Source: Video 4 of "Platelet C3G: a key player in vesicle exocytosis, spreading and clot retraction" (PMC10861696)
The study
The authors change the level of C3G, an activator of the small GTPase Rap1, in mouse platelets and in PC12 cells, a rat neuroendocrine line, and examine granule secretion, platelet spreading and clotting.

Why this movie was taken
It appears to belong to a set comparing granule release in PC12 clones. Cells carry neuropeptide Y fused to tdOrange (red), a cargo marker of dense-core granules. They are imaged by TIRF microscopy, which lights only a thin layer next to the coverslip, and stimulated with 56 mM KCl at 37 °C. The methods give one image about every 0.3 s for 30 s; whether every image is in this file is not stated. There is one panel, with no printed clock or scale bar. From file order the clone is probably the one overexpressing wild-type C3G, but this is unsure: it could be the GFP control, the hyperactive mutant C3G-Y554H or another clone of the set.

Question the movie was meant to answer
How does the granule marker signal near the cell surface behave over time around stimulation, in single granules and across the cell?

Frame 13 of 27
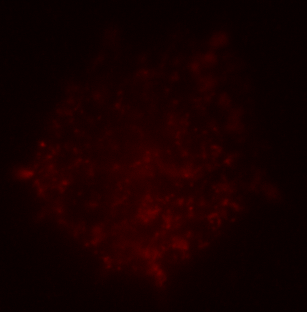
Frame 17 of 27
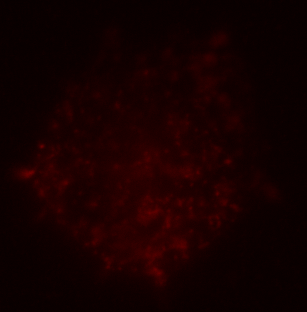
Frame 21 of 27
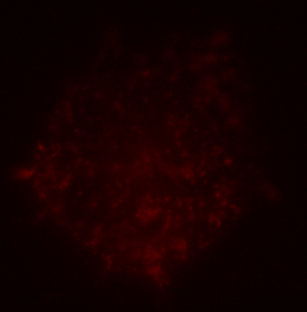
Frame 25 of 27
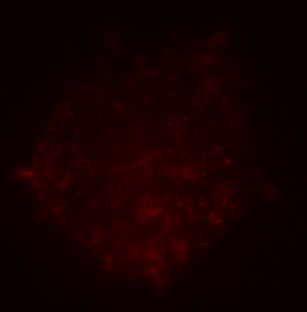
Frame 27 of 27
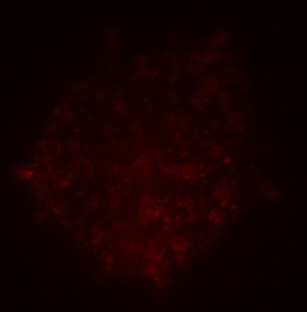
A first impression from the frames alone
The second marked granule begins and ends in the same soft patch: abrupt release or a reversible depth excursion. Seen: around frames 12-14 a soft patch occupies a spot that was darker before. A sharp NPY-tdOrange punctum emerges at its edge by frame 15-16, stays sharp to frame 22, then in frame 23 gives way to a wider, dimmer patch that is still there at the end. The notes measured nearly half the peak lost in one frame while the surroundings gained. Established: widening of a fusion pore can produce a local spread, but freely diffusing peptide should clear. Inference: because the state before resembles the state after, a granule dipping in and out of a deeper cluster fits as well as exocytosis. If it is release, the lingering patch means cargo retained in the cavity or stuck to the membrane or glass. Either reading is informative: slow cargo release, or a visit that could be scored wrongly as fusion.

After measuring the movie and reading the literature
One marked granule spreads, dims and lingers
In one film, one labelled granule arrives beside an existing fuzzy patch, stays sharp for several frames, then within one frame becomes a wider, dimmer spot that lasts to the end; this could be incomplete release or mere rearrangement, and the film cannot settle which.

What cannot be tested comes first: whether this granule fused. The film has no pH partner label, no depth measure and ends at frame 27. Everything below concerns one granule in one cell.

Dense-core granules near the coverslip glow under TIRF whether they fuse or merely move, so how a signal disappears matters. The second granule marked by the authors was re-examined. It appears at frames 13-14, brightens and drifts into place by frames 18-19, and stays sharp to frame 22. In frame 23 its peak falls by 29-47%, depending on the fit, and it widens. The annulus around it gains 8% against a typical 2% variation. Focus, drift, repeated frames and bleaching do not explain this.

One central claim fails. The granule does not end in the patch where it began: the early patch lies about 8 px to the upper right and remains throughout, and the late patch is new. About 55% of the central signal persists at a site with no excess before arrival. The argument that the state before resembles the state after, used for a reversible dip, loses its basis.

The cause stays open. At frame 23 net signal falls only 5% within 5 px and rises 12% within 7 px, before declining. That fits lateral spreading better than simple retreat. Against release, the gain is directional, toward existing structures, no 1.7-fold neutralisation flash is seen, the residual neither spreads nor fades further, and 8 of 87 other abrupt drops in four movies show annulus gains at least as large. I put incomplete release with retained cargo at about 40%, lateral rearrangement at 37% and depth excursion at 20%. These are inferences.

The paper scores fusion as the frame of maximum intensity with hand-drawn regions. Its Fig. 6B-C already shows spots that soften and linger, with mean signal still 70-85% at 4 s. The passages read do not discuss this granule or retreat. PMC2597054 already separates exocytosis, with a cloud and annulus rise, from slow approach and abrupt disappearance; what is left here is one granule with mixed signatures.

By screen, similar events occur in 1 of 3 comparable movies (2 of 22 drops in other3; 0 of 6 and 0 of 45 elsewhere), not checked by eye. Clones cannot be assigned. This is a modest caution about scoring single granules, not a new phenomenon.

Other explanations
1) Lateral rearrangement, about 37%: unresolved granules separate, or the granule smears along or merges with neighbours. FOR: directional gain, horizontal elongation; crowded moving surroundings; equal annulus gains elsewhere. AGAINST: no sharp daughter spot at f24-27. Test needed: faster imaging; cannot be run.
2) Depth excursion with partial retreat (the reader's alternative), about 20%. FOR: slow rise over about 5 frames, the signature PMC2597054 gives to approach without exocytosis. AGAINST: retreat alone should not add light around the spot, and 'before resembles after' fails since the residual is new. Blur above the focal plane could still widen it. Test needed: two-angle TIRF, or return of the spot; cannot be run.
3) Focus, drift, bleaching or splice artefact, under 3%: checks negative.

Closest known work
Nearest: PMC2597054 (opened by passages). NPY-Venus TIRF: diffuse cloud plus annulus rise means exocytosis; slow rise (about 3 s) then abrupt disappearance without cloud means approach or retrieval. Same: this exact ambiguity and the circle-plus-annulus test. Left as new: only that this one granule mixes both signatures (slow rise, annulus gain) and leaves a residual.
PMC4474633 (opened by passages): same reporter, NPY-td-mOrange2, flash on neutralisation then loss. Differs: no such flash found here.
PMC10861696 (source, opened by passages and Fig. 6): lingering signal in 6B-C.
PMC1665250 and PMC149960: not available; the first title, seen in a reference list, mentions differential protein retention after exocytosis, a lead only.

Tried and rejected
'Same patch before and after': rejected by subtraction. Defocus, drift, duplicates, bleaching: rejected.
Uniqueness: first screen gave the target as 1 of 2 abrupt drops in main, the only one with annulus gain above 1 grey level. The second, fit-based screen missed the target visible by eye, so its counts are not used. The third screen finds it: 15, 22, 6 and 45 abrupt persistent drops in main, other3, other7, other8; annulus gain of at least 0.058 of peak occurs in 2, 5, 1 and 1 of these, 9 of 88 including the target. Annulus gain is therefore not diagnostic. Many of these matches were not inspected by eye; other3 (188,296) and other7 (42,134), from the first screen, were viewed and show no clear lasting widened spot.
Pre-image-subtracted width fits became unstable from f23 (sigma 3.0-7.2) and are not used. The first arrowed granule fades gradually.

